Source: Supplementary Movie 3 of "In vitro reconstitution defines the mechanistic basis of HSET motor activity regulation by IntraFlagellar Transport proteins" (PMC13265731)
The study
The authors mix purified proteins in flow chambers, without cells, and use TIRF microscopy to ask whether and how intraflagellar transport (IFT) proteins affect HSET (KIFC1), a human kinesin-14 motor of the mitotic spindle. HSET is imaged alone or after incubation with different IFT proteins.

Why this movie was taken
It shows the HSET + IFT46 condition of the single-particle assay. Three panels show the same field in separate channels. Top: Tubulin, a stabilised (GMPCPP) porcine brain microtubule, dimly labelled with Atto 565 and attached to the coverslip. Middle: HSET, tagged with GFP (0.5 nM in this assay). Bottom: IFT46, SNAP-tagged and labelled with Alexa Fluor 647 (1 nM). The display is in inverted grey, so darker means more signal. Frames are 1.4 s apart; the printed clock runs from 0.0 to 169.4 s. Playback is 10 frames per second. Scale bar 3 µm.

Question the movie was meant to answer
In the presence of IFT46, how do HSET particles behave on the microtubule over time, and is there IFT46 signal on the microtubule or with the HSET particles?

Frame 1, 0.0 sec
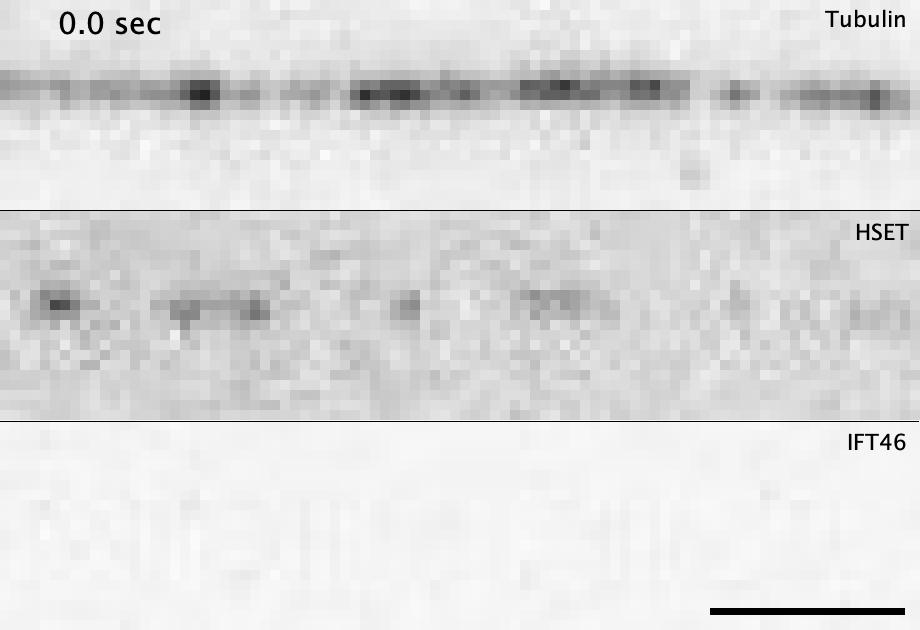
HSET, a kinesin-14, has already bound this microtubule at several sites, while IFT46 is not detectably bound to it or to the motors. HSET is a dimer with C-terminal motor heads that step toward the minus end and an N-terminal tail that binds microtubules on its own, which lets it crosslink and slide them in the spindle. In other in vitro work, single HSET dimers mostly diffuse along one microtubule, held by the tail, whereas clusters of several motors move processively. IFT46 belongs to the IFT-B complex of cilia, so the test is whether it can bind HSET and turn it into a directed mover, or leaves it as it is.

The GMPCPP lattice neither grows nor shrinks appreciably, so any displacement along it should belong to HSET. Its patchy tubulin signal probably reflects uneven dye incorporation, and nothing marks its polarity. HSET forms one strong spot near the left end of the visible stretch, a pair joined by weaker signal beside it, and fainter patches farther along. The strong spot may hold more motors, but one frame cannot establish that, nor tell diffusing from stepping or stationary particles. The IFT46 channel shows only background, with no spots matching HSET.

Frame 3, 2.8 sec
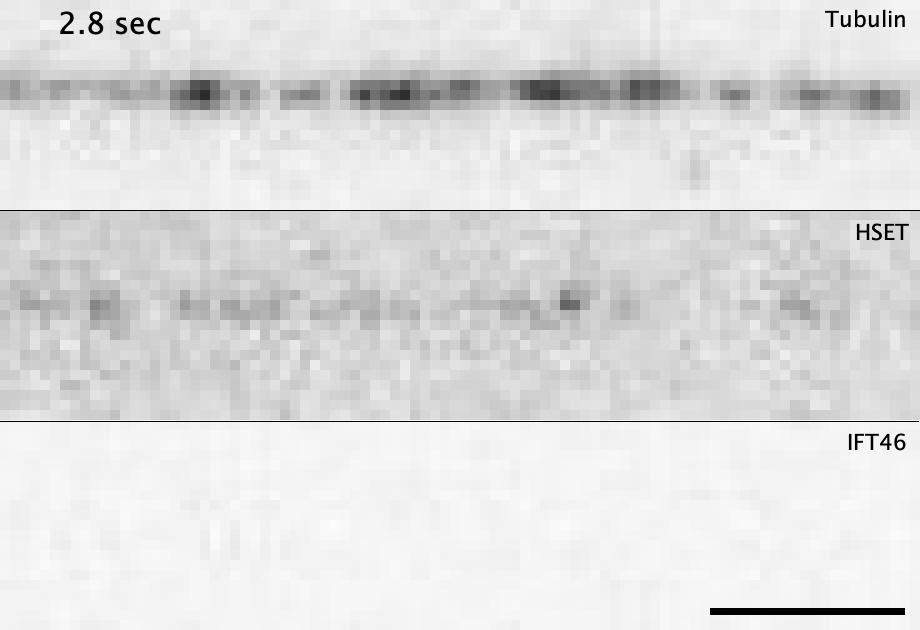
HSET is exchanging positions along the microtubule quickly, which fits mobile, weakly held motors better than stationary or steadily walking ones. The strong spot near the left end gives way to broad, weak signal by 1.4 s, and at 2.8 s a fainter spot lies about 0.75 µm to its right. Mid-microtubule, diffuse HSET signal sharpens into one compact spot by 2.8 s.

In other work, single HSET dimers are not processive but diffuse at about 0.06 µm²/s, a typical 0.4 µm between frames here, whereas multimotor HSET clusters walk at about 0.15 µm/s, only 0.2 µm per frame (PMC6037785). Diffusion is therefore the likelier reading, with motion during the exposure probably smearing some particles. Unbinding and rebinding could look the same, and particle identities are uncertain at this sampling. The strong spot's rapid loss weakens the idea that it was a stable multimotor cluster.

The tubulin pattern holds still, so the lattice is not carrying HSET along. IFT46 remains at background, with no detectable partner on any HSET spot.

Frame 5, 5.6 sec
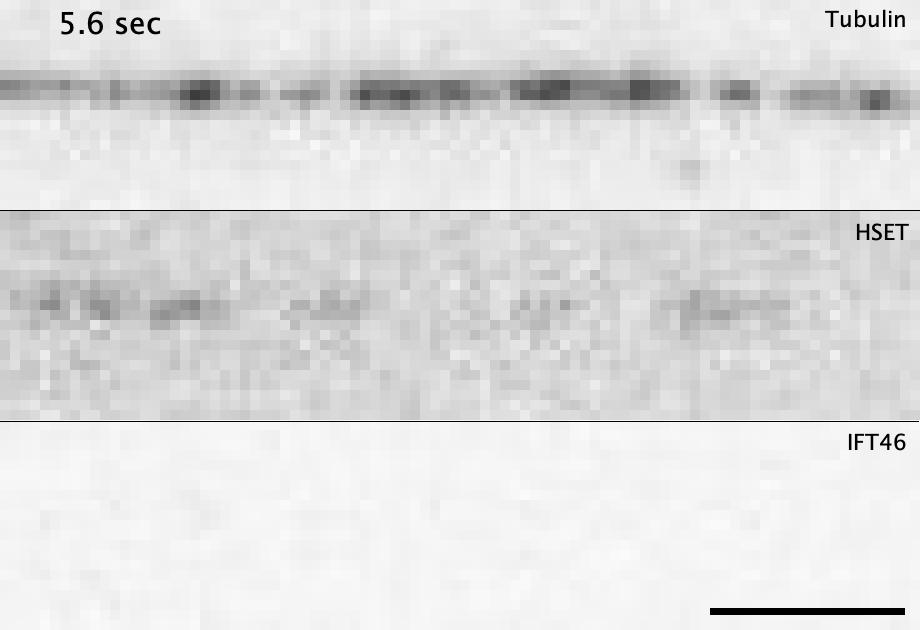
HSET keeps redistributing along the lattice without a common direction, which strengthens the reading of weakly tethered, diffusing motors over minus-end-directed walking. The compact mid-microtubule spot broadens by 4.2 s and leaves only faint signal there at 5.6 s. Farther right, HSET now forms a smear nearly 2 µm long. It could have come from the mid-microtubule motor moving right, from the weak right-hand patch moving left, or from new binding; these frames cannot decide. A smear that long probably reflects several dimers or fast movement during the exposure, rather than one compact cluster.

Near the left end, HSET remains more consistently present: one spot stays close to its earlier position and a neighbour is visible at 4.2 and 5.6 s. These motors may be held longer there, or different dimers may be occupying the same stretch.

IFT46 stays at background at both the persistent and the mobile HSET signals, so there is still no sign that it joins or directs these motors.

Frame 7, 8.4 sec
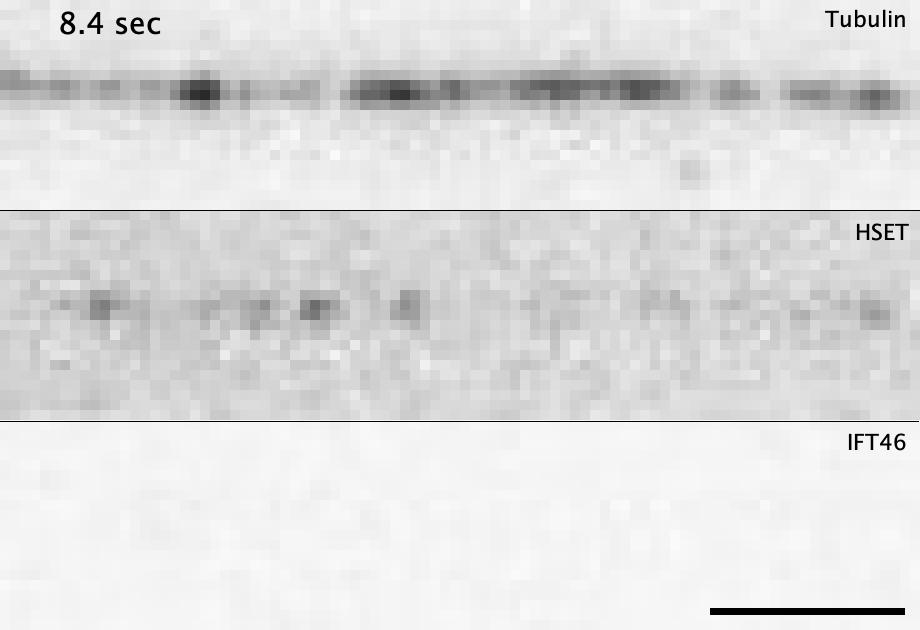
HSET motors briefly crowd together near the left end and then thin out, which suggests transient overlap on a shared track rather than assembly of a lasting cluster. The two neighbouring signals there become one stronger patch, about 1 µm long, at 7.0 s. By 8.4 s a single, weaker compact spot remains, so at least some HSET has probably moved away, unbound or bleached. Its position matches a 5.6 s spot, but the intervening merger means it need not be the same dimer.

Elsewhere, the elongated HSET signal beside this pair fades, and compact spots stand out farther along the left half by 8.4 s. The long right-hand smear also disperses, and a spot appears about 1.5 µm beyond it, perhaps a diffusing motor from the smear, one arriving from the right edge, or a fresh landing. With dimers this close, identities cannot be linked, and no shared direction emerges.

IFT46 remains at background, even where HSET is most concentrated.

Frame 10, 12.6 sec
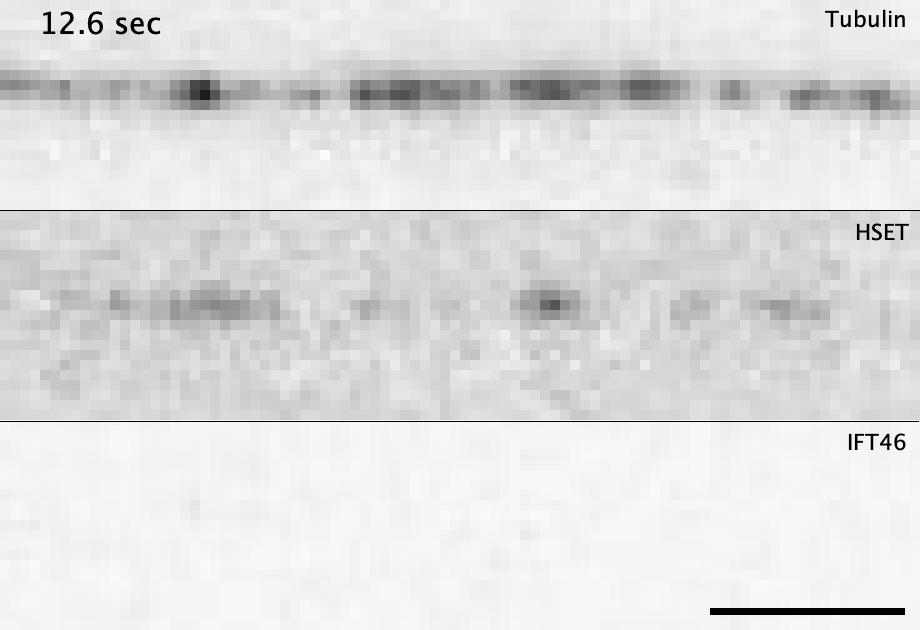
HSET appears to shuttle back and forth on the lattice, which is what a tail-tethered, diffusing motor would do and a minus-end-directed walker would not. If the compact spot near the left end is one particle, it shifts about 0.8 µm right by 9.8 s, then about 1.3 µm left by 11.2 s. Such a reversal on one microtubule cannot be steady stepping. Weak HSET signal was already present at 9.8 s where the spot reappears at 11.2 s, so unbinding with a new landing, or another dimer staying there, remains possible.

By 12.6 s, HSET forms a weak patch nearly 2 µm long beside that region, probably several overlapping or fast-moving dimers. A compact, stronger spot appears just right of the middle, where HSET was faint at 11.2 s. Diffusing motors may have met or paused there, or a fresh dimer may have landed; its strength in one frame does not establish a cluster.

IFT46 gives no signal above noise at either site, so this motion shows no sign of IFT46 engagement.

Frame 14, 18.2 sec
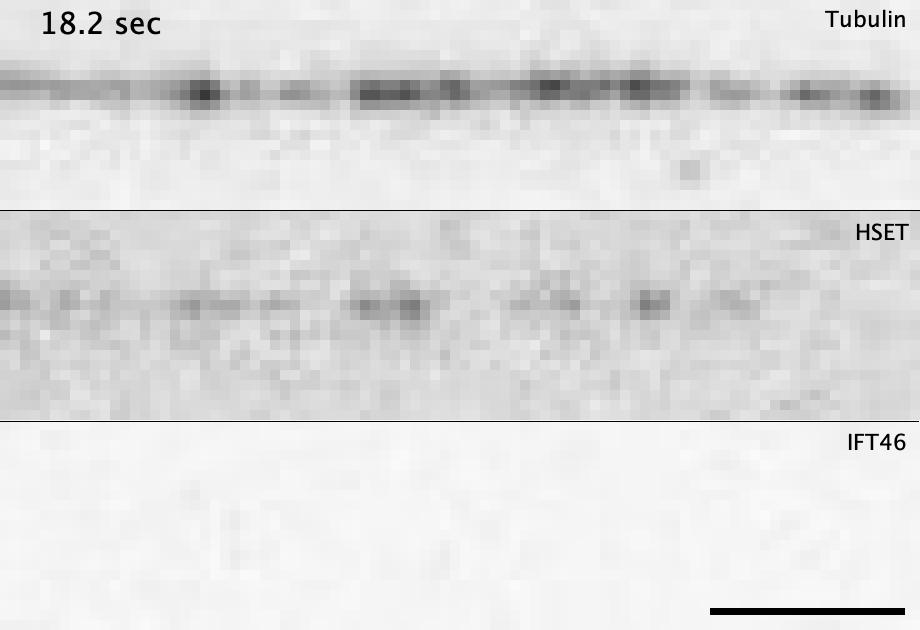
HSET remains mobile on the microtubule, and its brief concentrations still disperse within a second or two, which argues against the strong mid-microtubule spot at 12.6 s being a lasting multimotor cluster. HSET there spreads into weaker signal by 14.0 s, partly sharpens at 15.4 s, then weakens again. Some HSET stays near this site throughout, so motors may be wandering locally, or departing dimers may be replaced by new ones.

By 18.2 s, HSET forms a stronger pair left of the middle and a new compact spot about 1.5 µm right of the mid-site. That spot could be a motor from the middle, one coming back from farther right, or a fresh landing. Weak HSET signal was already present in the pair's region, so both accumulation and arrival are plausible.

These HSET spots lie over tubulin-rich stretches, but those stretches persist while HSET comes and goes, so lattice labelling alone does not explain them. IFT46 remains at background, with no detectable recruitment by HSET.

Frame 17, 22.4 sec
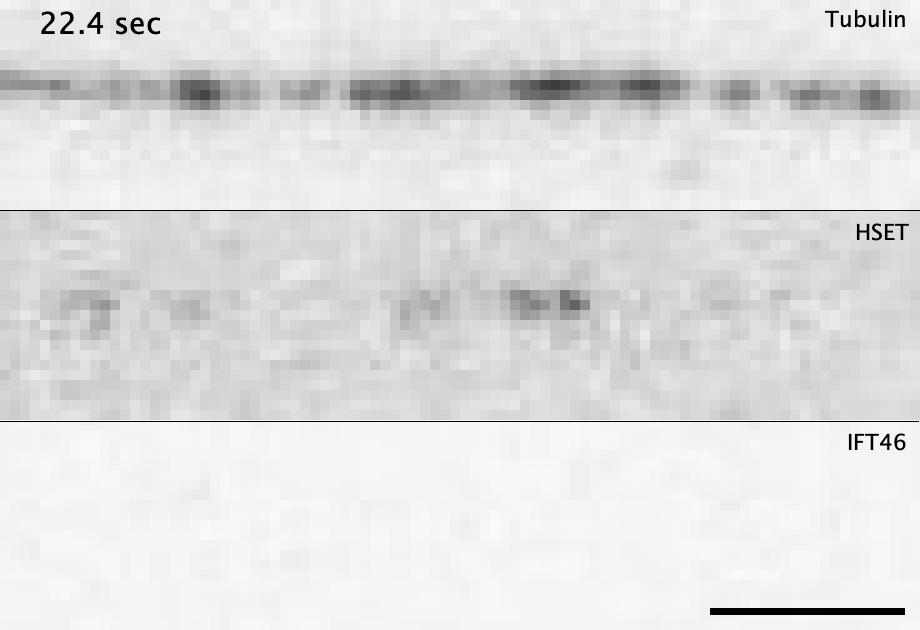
HSET concentrates near mid-microtubule and changes arrangement there every frame, as expected of dimers diffusing and exchanging on a shared track rather than assembling into a stable cluster. At 19.6 s two HSET spots sit about 1.3 µm apart; by 21.0 s a patch roughly 0.8 µm long lies between them, and at 22.4 s it resolves into two spots about 0.65 µm apart. Motors may have approached from opposite sides and separated, which on a microtubule of single polarity could not all be minus-end walking. Weak HSET signal had stood at both final positions since 16.8 s, though, so the right-hand motor may simply have moved left onto a stretch that already held HSET. That one-way shift alone would not exclude directed motion, and turnover of dimers could produce the same pattern.

Elsewhere, the pair left of the middle weakens, showing that this concentration was also short-lived. HSET signal just right of the mid-site, still visible at 21.0 s, is nearly gone by 22.4 s, through departure, unbinding or bleaching.

IFT46 remains at background even where HSET converges, so the crowding shows no detectable IFT46 involvement.

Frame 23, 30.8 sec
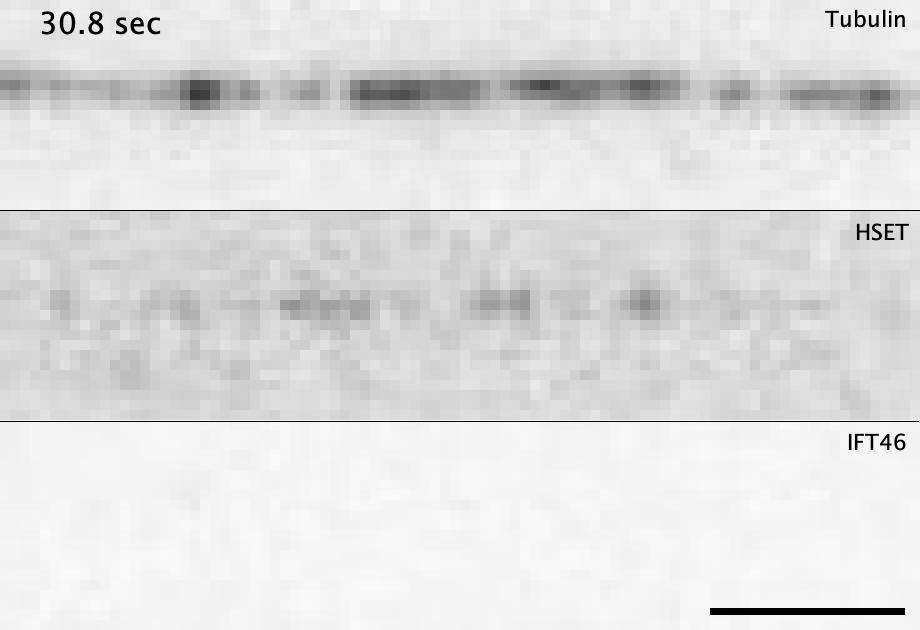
HSET keeps dispersing and reversing on the lattice, as expected of a diffusing motor that IFT46 has not converted into a walker. The mid-microtubule pair merges into one strong patch at 23.8 s, then spreads into weak signal nearly 2 µm long by 25.2 s and fades further by 26.6 s. The crowding therefore lasts only seconds, although bleaching could contribute to the fading.

Farther right, an HSET spot stands out at 26.6 s. If it is one particle, it shifts about 0.9 µm left, returns by 29.4 s, then moves about 1.4 µm left by 30.8 s. Each jump would need roughly 0.6–1 µm/s, several times the 0.15 µm/s reported for processive HSET clusters (PMC6037785), and the reversals themselves exclude steady walking. Alternatively, the strong 29.4 s spot unbound and a neighbour moved right to the 30.8 s position.

HSET left of the middle also regroups, forming a patch over 1 µm long at 30.8 s. IFT46 stays at background throughout, even at the strongest HSET spots.

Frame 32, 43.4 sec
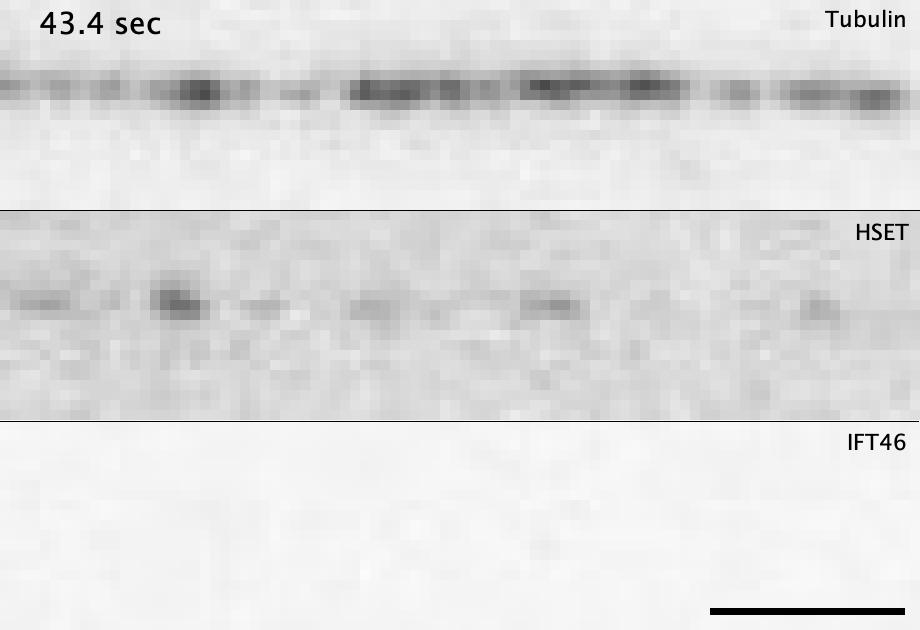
HSET motors continue to diffuse and exchange on the lattice, and the brightest new concentration appears between consecutive frames. At 42.0 s, HSET forms two modest spots about 1.5 µm apart near the left tubulin-rich stretch; by 43.4 s there is one strong spot close to the left one, with only faint signal remaining near the other. The second motor may have diffused in to overlap the first, or a dimer may have landed there, so a lasting cluster is not implied.

Mid-microtubule, HSET is compact at 35.0 and 36.4 s, spreads to over 1 µm by 39.2 s, weakens at 42.0 s and partly regathers at 43.4 s. This looks like repeated local wandering or replacement, not progress toward one end.

An HSET spot off the microtubule, probably stuck to the glass, stays in place from 30.8 to 39.2 s. Stage drift therefore cannot explain the shuffling on the lattice. IFT46 remains at background, even where HSET is strongest.

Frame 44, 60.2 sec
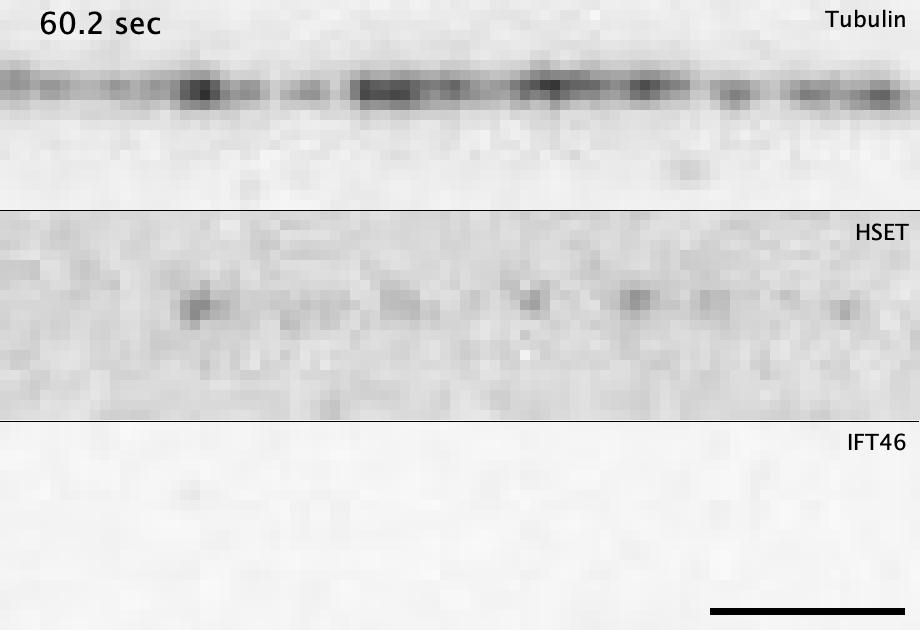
HSET still wanders and exchanges along the lattice, and its strong concentrations near the left end move or rebuild every few seconds. The strong spot there holds through 44.8 s, lies about 0.65 µm left by 46.2 s, is strong again at 47.6 s and has reached about 1.7 µm left of its start by 49.0 s. If that is one particle, it went one way at about 0.3 µm/s, twice the speed reported for processive HSET clusters (PMC6037785). Two other spots have appeared in this stretch by 49.0 s, so exchange is equally possible.

At 50.4 s a strong spot stands on the tubulin-rich site, by 51.8 s HSET forms a nearly continuous streak about 2.6 µm long, and at 53.2 s one strong spot re-forms. The stretch is only weakly occupied at 54.6 s, yet a compact spot is back on the tubulin-rich site at 60.2 s. Dimers probably unbind and others land or diffuse in; bleaching alone cannot explain the recovery. Mid-microtubule, a compact HSET spot at 54.6 s is faint at 57.4 s, and two spots about 1.6 µm apart stand out by 60.2 s.

IFT46 shows one faint smudge beside the left HSET spot at 60.2 s. It sits on the tubulin-rich site, where an equally weak, stationary signal has been present since the start of the movie, so it does not report a new binding event.

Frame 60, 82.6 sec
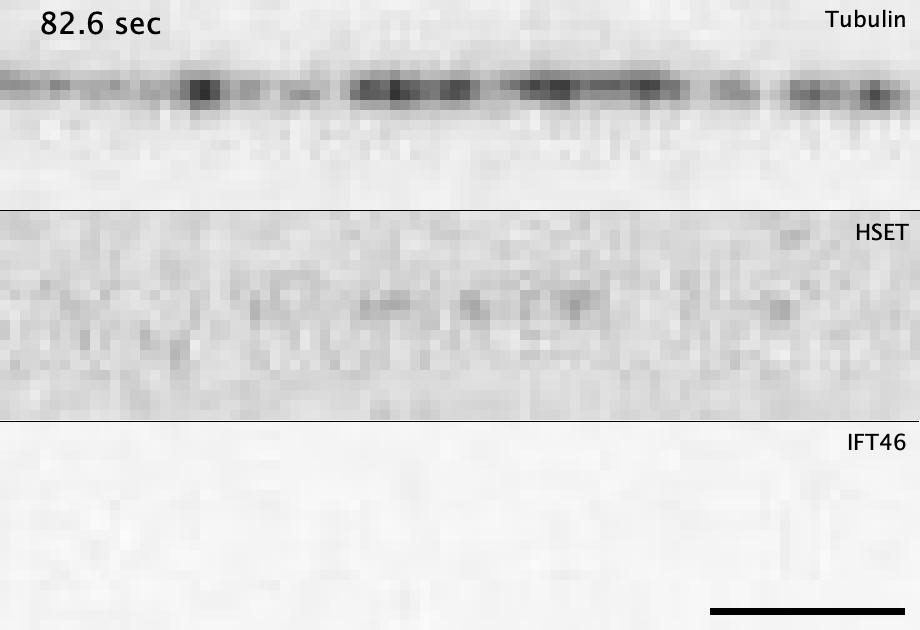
A single IFT46 particle now binds along the microtubule and travels on it, the first clear sign of IFT46 on the lattice. It is absent at 65.8 s, present in all eight frames from 67.2 to 77.0 s, and gone at 78.4 s. It shifts left by about 1.7 µm in total, with uneven steps and one backward move of about 0.14 µm, while staying on the microtubule line. Its brightness stays roughly steady and then vanishes in one frame, which fits unbinding or a single bleaching step.

Its mean speed, about 0.17 µm/s, is close to the 0.15 µm/s of processive HSET clusters (PMC6037785), so it could have ridden a stepping motor. Diffusion could also do this: a single HSET dimer, at the diffusion coefficient in that study, would typically cover about 1.1 µm in the same 9.8 s. Faint HSET signal lies roughly 0.1–0.4 µm from IFT46 in each frame, close enough for a dim carrier moving between channel exposures. Similar faint signals are common on this lattice, so chance can explain the proximity. The study's supplement reports that IFT46 alone does not bind microtubules, which makes carriage by HSET more plausible than direct lattice binding, but one event cannot decide it.

HSET otherwise keeps exchanging: the strong left-end spot of 64.4 s disperses by 67.2 s, HSET gathers on the nearby tubulin-rich site at 70.0 s, and a compact spot farther right at 78.4 s weakens by 82.6 s.

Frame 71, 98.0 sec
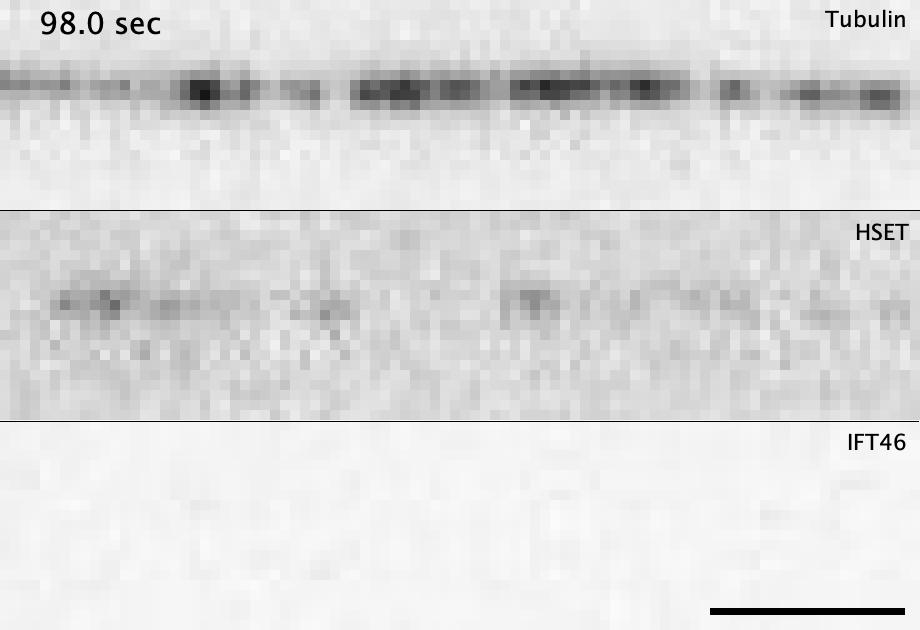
HSET still diffuses and exchanges on the lattice, and near mid-microtubule it concentrates into one very strong spot before moving back. A compact HSET spot strengthens there from 84.0 s and drifts only about 0.5 µm left by 89.6 s, when a second, weaker spot sits about 1.1 µm to its right. HSET spreads over about 2.5 µm at 92.4 s, and at 93.8 s it forms the strongest spot so far in the movie, about 0.9 µm left of the 89.6 s position. That concentration is already elongated at 95.2 s and weaker at 96.6 s, and by 98.0 s a compact spot is back near the 89.6 s position.

Several dimers probably overlapped briefly at 93.8 s. If one group made the whole excursion, it moved left and then right at similar speeds of about 0.2 µm/s. The leftward part alone could fit directed motion, but the return fits diffusion, or turnover between dimers, better than minus-end walking.

Near the left end, HSET concentrates by 98.0 s into a patch about 1 µm long where it was weaker at 95.2 s. The patch lies over dimly labelled lattice, so dense tubulin label is not needed for HSET to gather.

IFT46 is back at background, even at the strongest HSET spot. Its single visit left no obvious lasting change in HSET, whose continued wandering does not require detectable IFT46.

